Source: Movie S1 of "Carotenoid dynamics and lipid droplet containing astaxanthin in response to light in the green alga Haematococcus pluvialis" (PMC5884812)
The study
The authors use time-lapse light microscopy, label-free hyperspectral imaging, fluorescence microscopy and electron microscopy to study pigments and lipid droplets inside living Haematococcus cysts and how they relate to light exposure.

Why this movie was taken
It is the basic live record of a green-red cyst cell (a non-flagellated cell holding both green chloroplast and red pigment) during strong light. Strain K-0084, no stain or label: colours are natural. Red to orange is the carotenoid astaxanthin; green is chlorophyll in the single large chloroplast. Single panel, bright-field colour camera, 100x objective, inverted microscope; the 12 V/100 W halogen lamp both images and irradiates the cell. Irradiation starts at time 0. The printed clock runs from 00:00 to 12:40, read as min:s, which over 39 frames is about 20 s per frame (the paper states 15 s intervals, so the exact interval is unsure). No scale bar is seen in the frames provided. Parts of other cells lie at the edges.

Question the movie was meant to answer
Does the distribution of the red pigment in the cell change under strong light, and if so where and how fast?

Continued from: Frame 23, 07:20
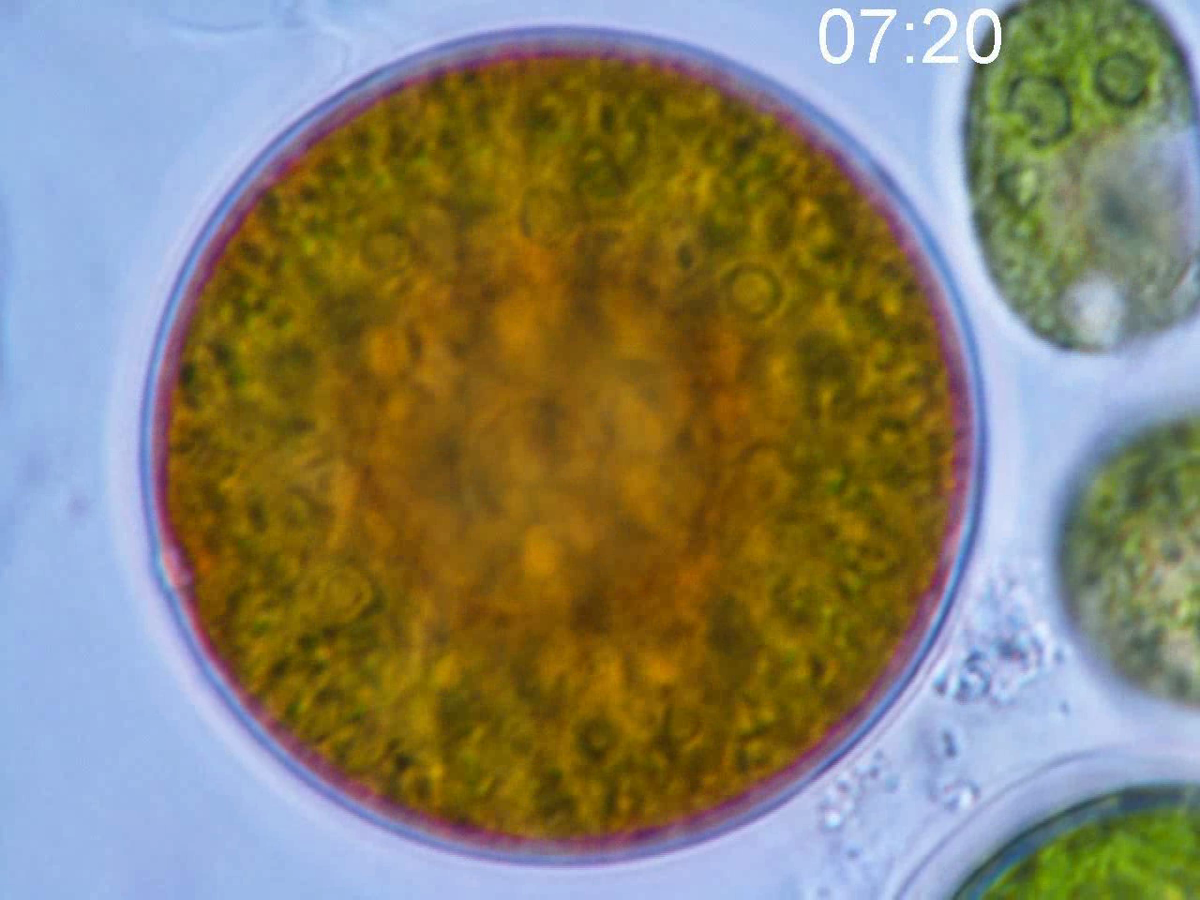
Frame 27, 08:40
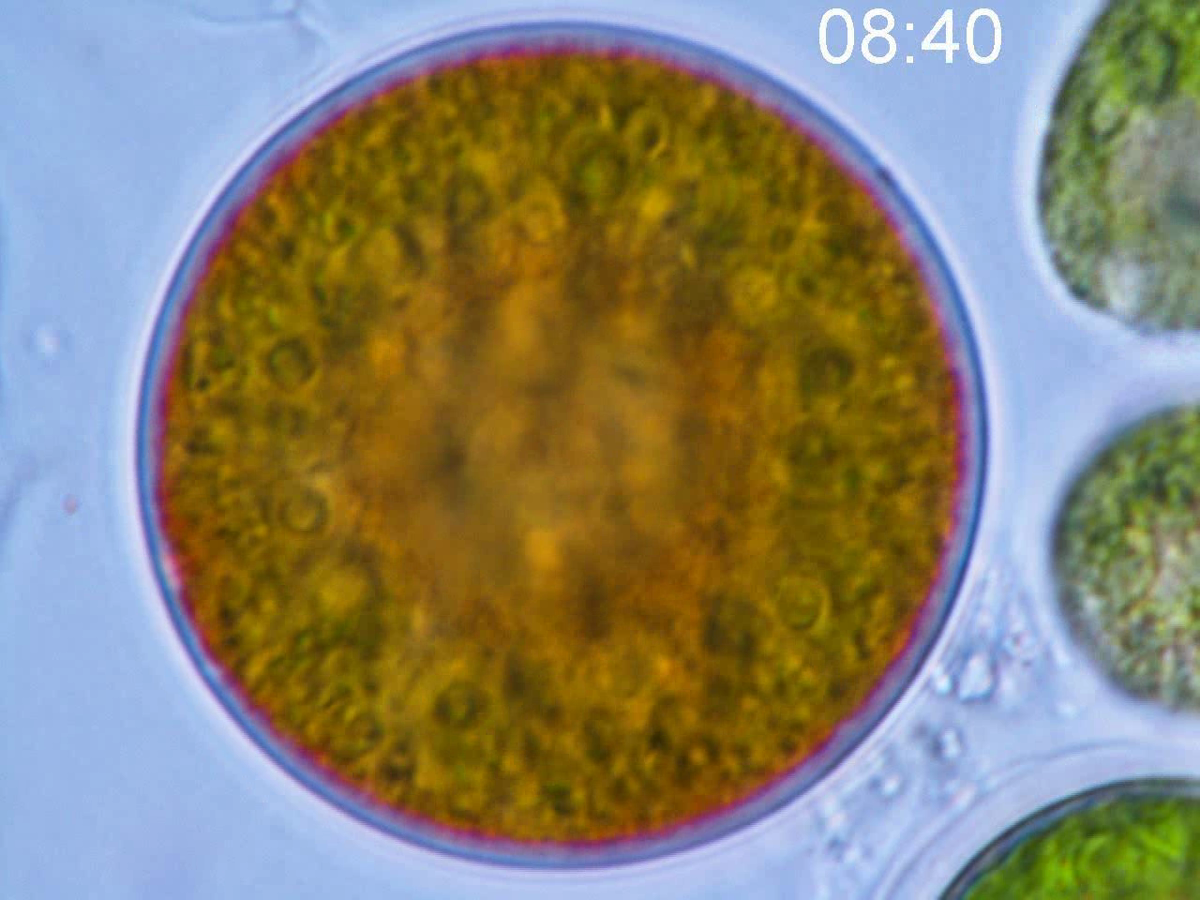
The cyst's screen over the chloroplast has levelled off, but its central store is still draining slowly. The chloroplast stays olive-amber with little clear green left, while the last ring of the store fades and now barely exceeds its surroundings; its middle is paler than the chloroplast. Export has slowed compared with the first minutes, as expected if the dense store is running down. Droplets may also be returning, but net change alone cannot show this.

The abrupt change between 07:40 and 08:00 is a refocus, and it is informative. It brings back ringed bodies, probable pyrenoids, that lie close to where they were seen at 00:00, the clearest within about 5% of the cell radius, so the chloroplast has stayed anchored while pigment passed over it. Chloroplast at this level is amber too, so the screen is not confined to one plane. The cortical pigment resolves into a narrow, finely beaded line, consistent with droplets packed beneath the plasma membrane. Some of the thickening I described at 05:40 may therefore have been defocus.

The astaxanthin-poor neighbour shifts back and forth but stays green.

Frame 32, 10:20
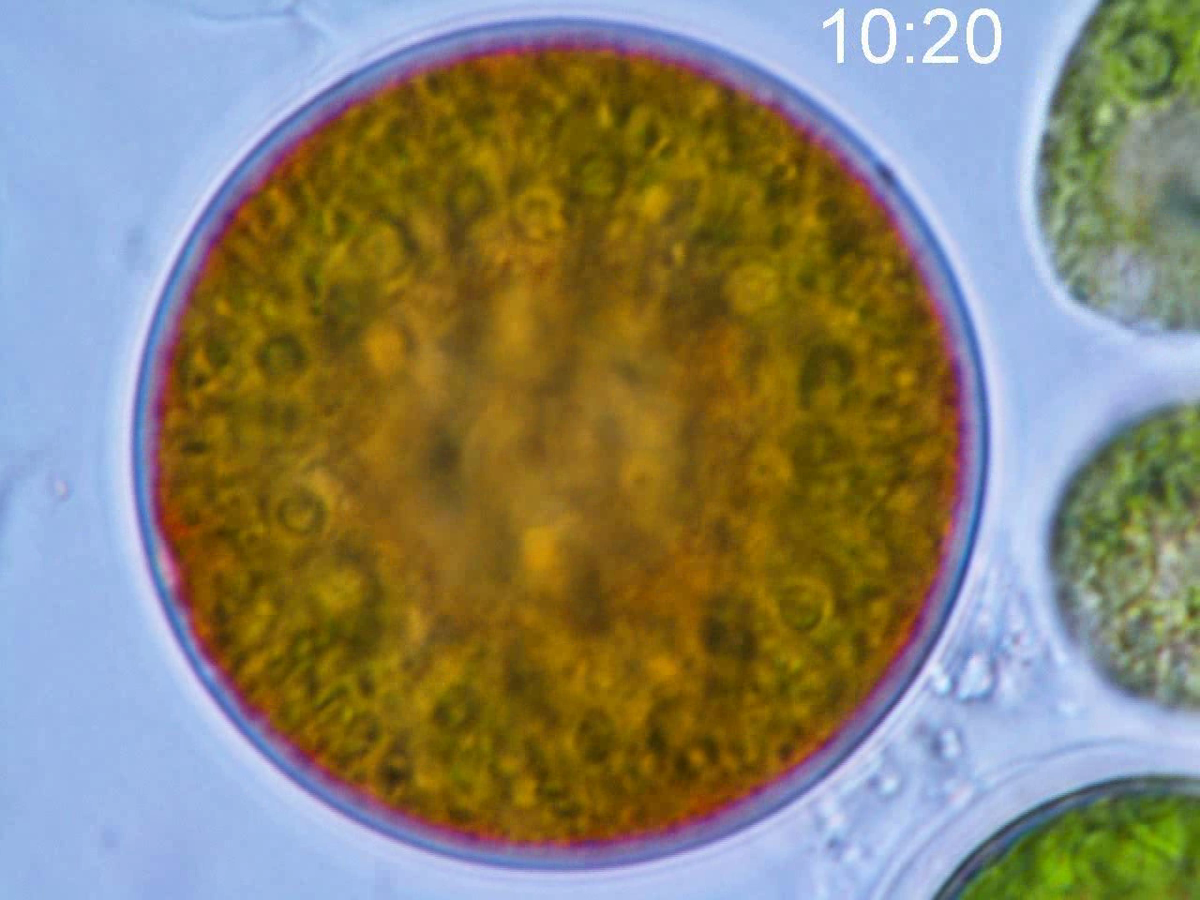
The cyst holds its screen over the chloroplast while its former store continues to pale. The ring that marked the store has now faded to the level of the surrounding chloroplast, so no central excess remains, and the middle of the cell is lighter than the rest. The chloroplast stays olive-amber, and the beaded cortical line persists and gains slightly. Slow outward transport probably continues, although another process now competes as an explanation.

The cyst is widening slowly, with its wall now about 3% farther out than at 00:00, and the near edges of the stationary neighbouring cells are creeping toward it while debris between them stays put. Swelling or gradual flattening of the cells under the mount could account for this, and flattening would also thin the light path and pale the centre. With the lamp still on, pigment shows no net retreat to the centre, so the cell retains droplets outside, either anchored or by balanced traffic. Bright-field cannot separate these, nor show how much the screen relieves photosynthesis. The probable pyrenoids stay close to their places.

The astaxanthin-poor neighbour rocks repeatedly toward and away from the cyst, so it is probably still motile or only loosely attached. It stays green.

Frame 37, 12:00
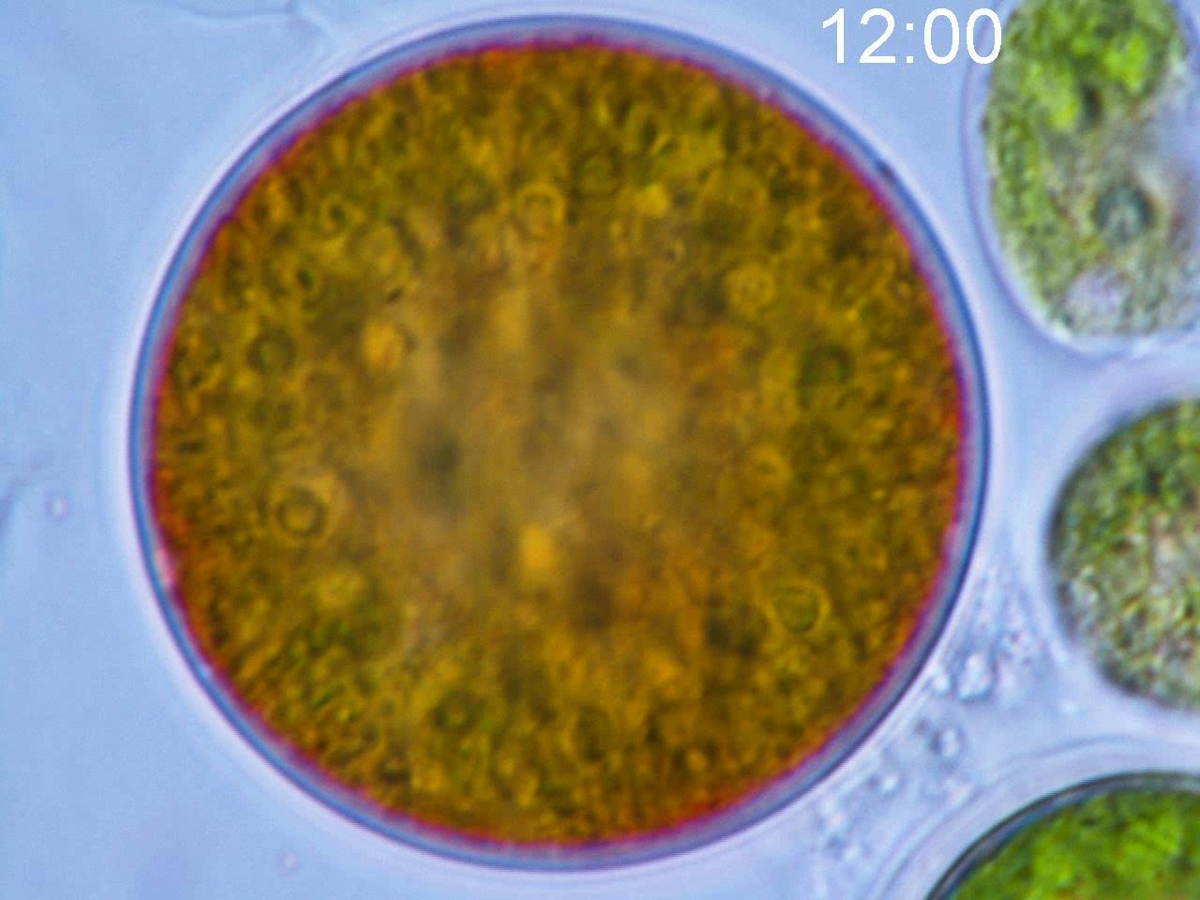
The cyst keeps its astaxanthin dispersed, and what changes now is slow and confined mainly to the centre and the edge. The last orange patches bordering the former store blend away, and the whole central region becomes paler than the chloroplast around it. The cortical line stays beaded and continuous and still gains a little, while pigment over the chloroplast is steady. The screen is thus established where the chlorophyll lies, but the cell as a whole has not reached a strict steady state. A remaining trickle of droplets to the cortex would explain this; so, in part, would the continued slight widening of the cell, which may be thinning it. The same probable pyrenoids stay in place, so the chloroplast is still anchored.

The astaxanthin-poor neighbour shifts toward the cyst and partly turns, mainly by 11:20, then moves little. It now shows a thin outer envelope separated from its protoplast by a clear gap. In other work, flagellated Haematococcus cells have such a gap, filled with extracellular matrix, so this supports a motile-type cell, though no flagella are resolved. Its chloroplast remains green.

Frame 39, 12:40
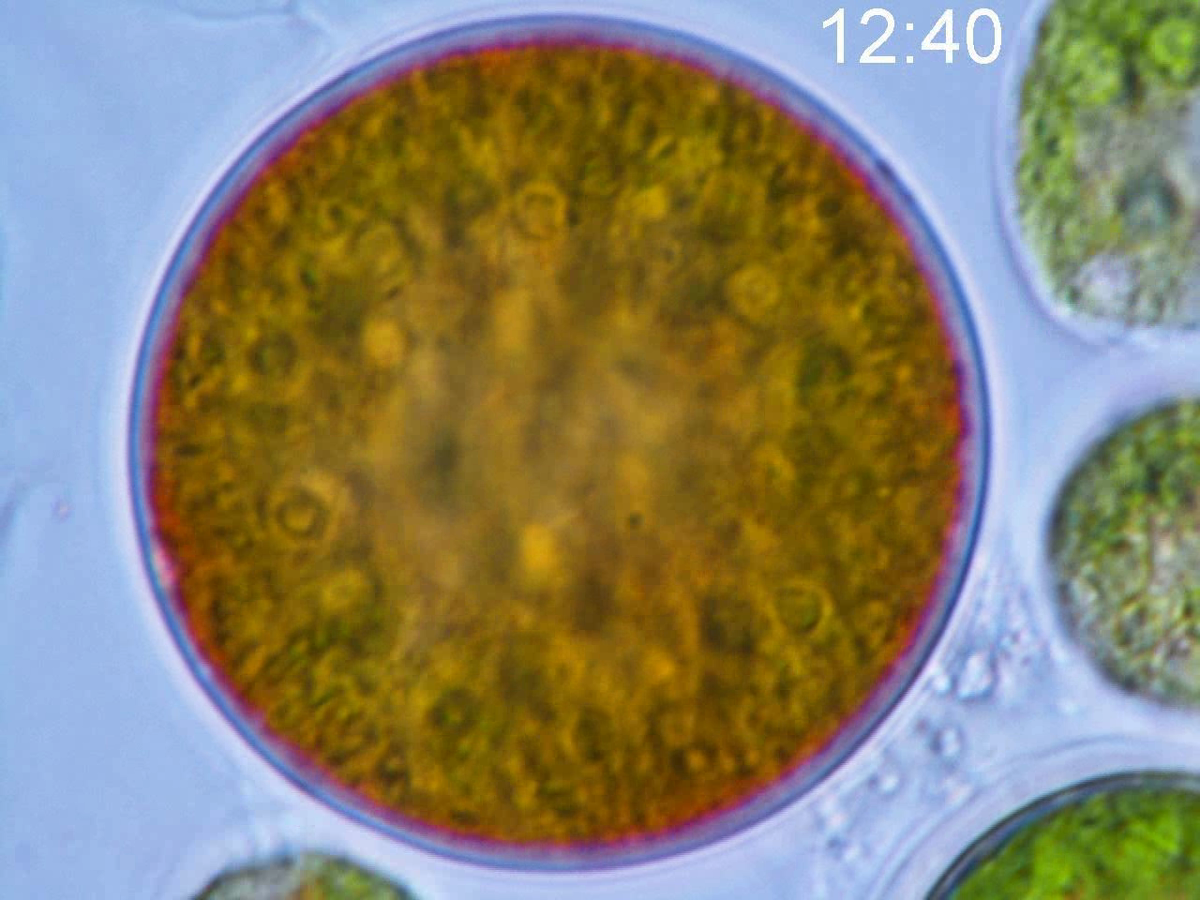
The cyst ends the recording with its astaxanthin still dispersed. The olive-amber cover over the chloroplast and the beaded cortical line show no clear change since 12:00, and the probable pyrenoids hold their places. The central region, once the densest part of the cell, is now paler than the chloroplast around it. Under constant light the cell therefore maintains a peripheral arrangement, whether by retaining droplets there or by balancing traffic in both directions. Across the movie, a central store began spreading within about 20 s and moved outward over minutes, which fits redistribution better than new synthesis. The lamp never goes off, so the movie cannot show whether darkness would return the pigment to the centre, and it does not measure photoprotection.

The astaxanthin-poor neighbour backs away and turns slightly, bringing a ringed body, probably a pyrenoid, into view, and its chloroplast stays green. Another mostly green cell with some orange inside reaches the cyst's vicinity by 12:40. It arrived within 20 s, so it is probably swimming or drifting, and its earlier light exposure is unknown.

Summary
This resting cyst moves a ready-made light screen over its chloroplast. Astaxanthin, which in other work on this strain lies in oil droplets around the nucleus (PMC3543331), begins as a dense central store about half the cell's width, leaving the peripheral chloroplast exposed (00:00). There is little or no lag: chloroplast at the store's border gains tint on all sides within about 20 s. The halo then spreads outward in order, saturating the innermost chloroplast by about 02:00, covering the middle part by 03:40 and most of the outer part by 05:40, when a reddish band lines the cortex. The chloroplast cover levels off by about 07:20. The store empties more slowly, with about 60% of its total paling done at 05:40, 80% at 08:40 and 90% at 10:20; by then it no longer exceeds its surroundings, and by 12:40 the centre is the palest part. Loss at the centre with gain outside, within minutes, fits droplet relocation rather than synthesis. Several probable pyrenoids stay close to their places, so the chloroplast appears anchored while droplets probably pass through cytoplasmic channels and over its surface.

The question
Yes: the red pigment redistributes from centre to periphery, and the movie shows this clearly for one cell. Compare 00:00 with 02:20 (inner chloroplast covered), 05:40 (most green masked, cortical band present) and 12:40 (centre paler than chloroplast). Covering the chloroplast takes about six to seven minutes, but the store and cortex are still changing slowly at the end; a 20 s versus 15 s interval would rescale times by a quarter. The movie answers the cause only partly. It has no dim-light control, and lamp heating or mounting could contribute. Steady background and astaxanthin-poor neighbours staying green argue against colour drift. Single droplets, three-dimensional routes and photoprotection are not shown. Reversal is not shown here either, but the paper's Movie S2 shows another cell doing the opposite: dispersed pigment gathers centrally over about 25 minutes, mostly after 07:30, and the periphery turns green. Its lighting is not printed on it.

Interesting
1. The cyst widens by about 3-4% and its protoplast by about 5% between 00:00 and 12:40, with most of the wall's growth after about 06:00. At constant focus from 08:00, the near edges of two stationary neighbours also creep toward it while debris stays put. A shared cause, such as flattening as the mount dries or osmotic swelling, is therefore likely, and flattening could explain part of the late central paling. The enlargement is fairly sure; its cause is a guess. Test with z-stacks, a sealed spacer-supported mount, unirradiated controls and altered osmolarity.

2. Reddish flecks strengthen at the cortex by 02:20, while green chloroplast still separates them from the main front. Droplets may take fast channels, or a small cortical pool may exist beforehand. Confidence is moderate, because out-of-plane routes are hidden. Test with fast three-dimensional droplet tracking or Raman imaging.

3. The refocus at 08:00 brings back probable pyrenoids close to their positions at 00:00, although pigment has meanwhile spread past them on all sides and shows no net retreat. This suggests an anchored chloroplast with active transport and retention, but diffusion after droplet release is possible. Anchoring is fairly sure; mechanism is a guess. Test with actin and microtubule inhibitors, droplet photobleaching late in irradiation, and a dark period.

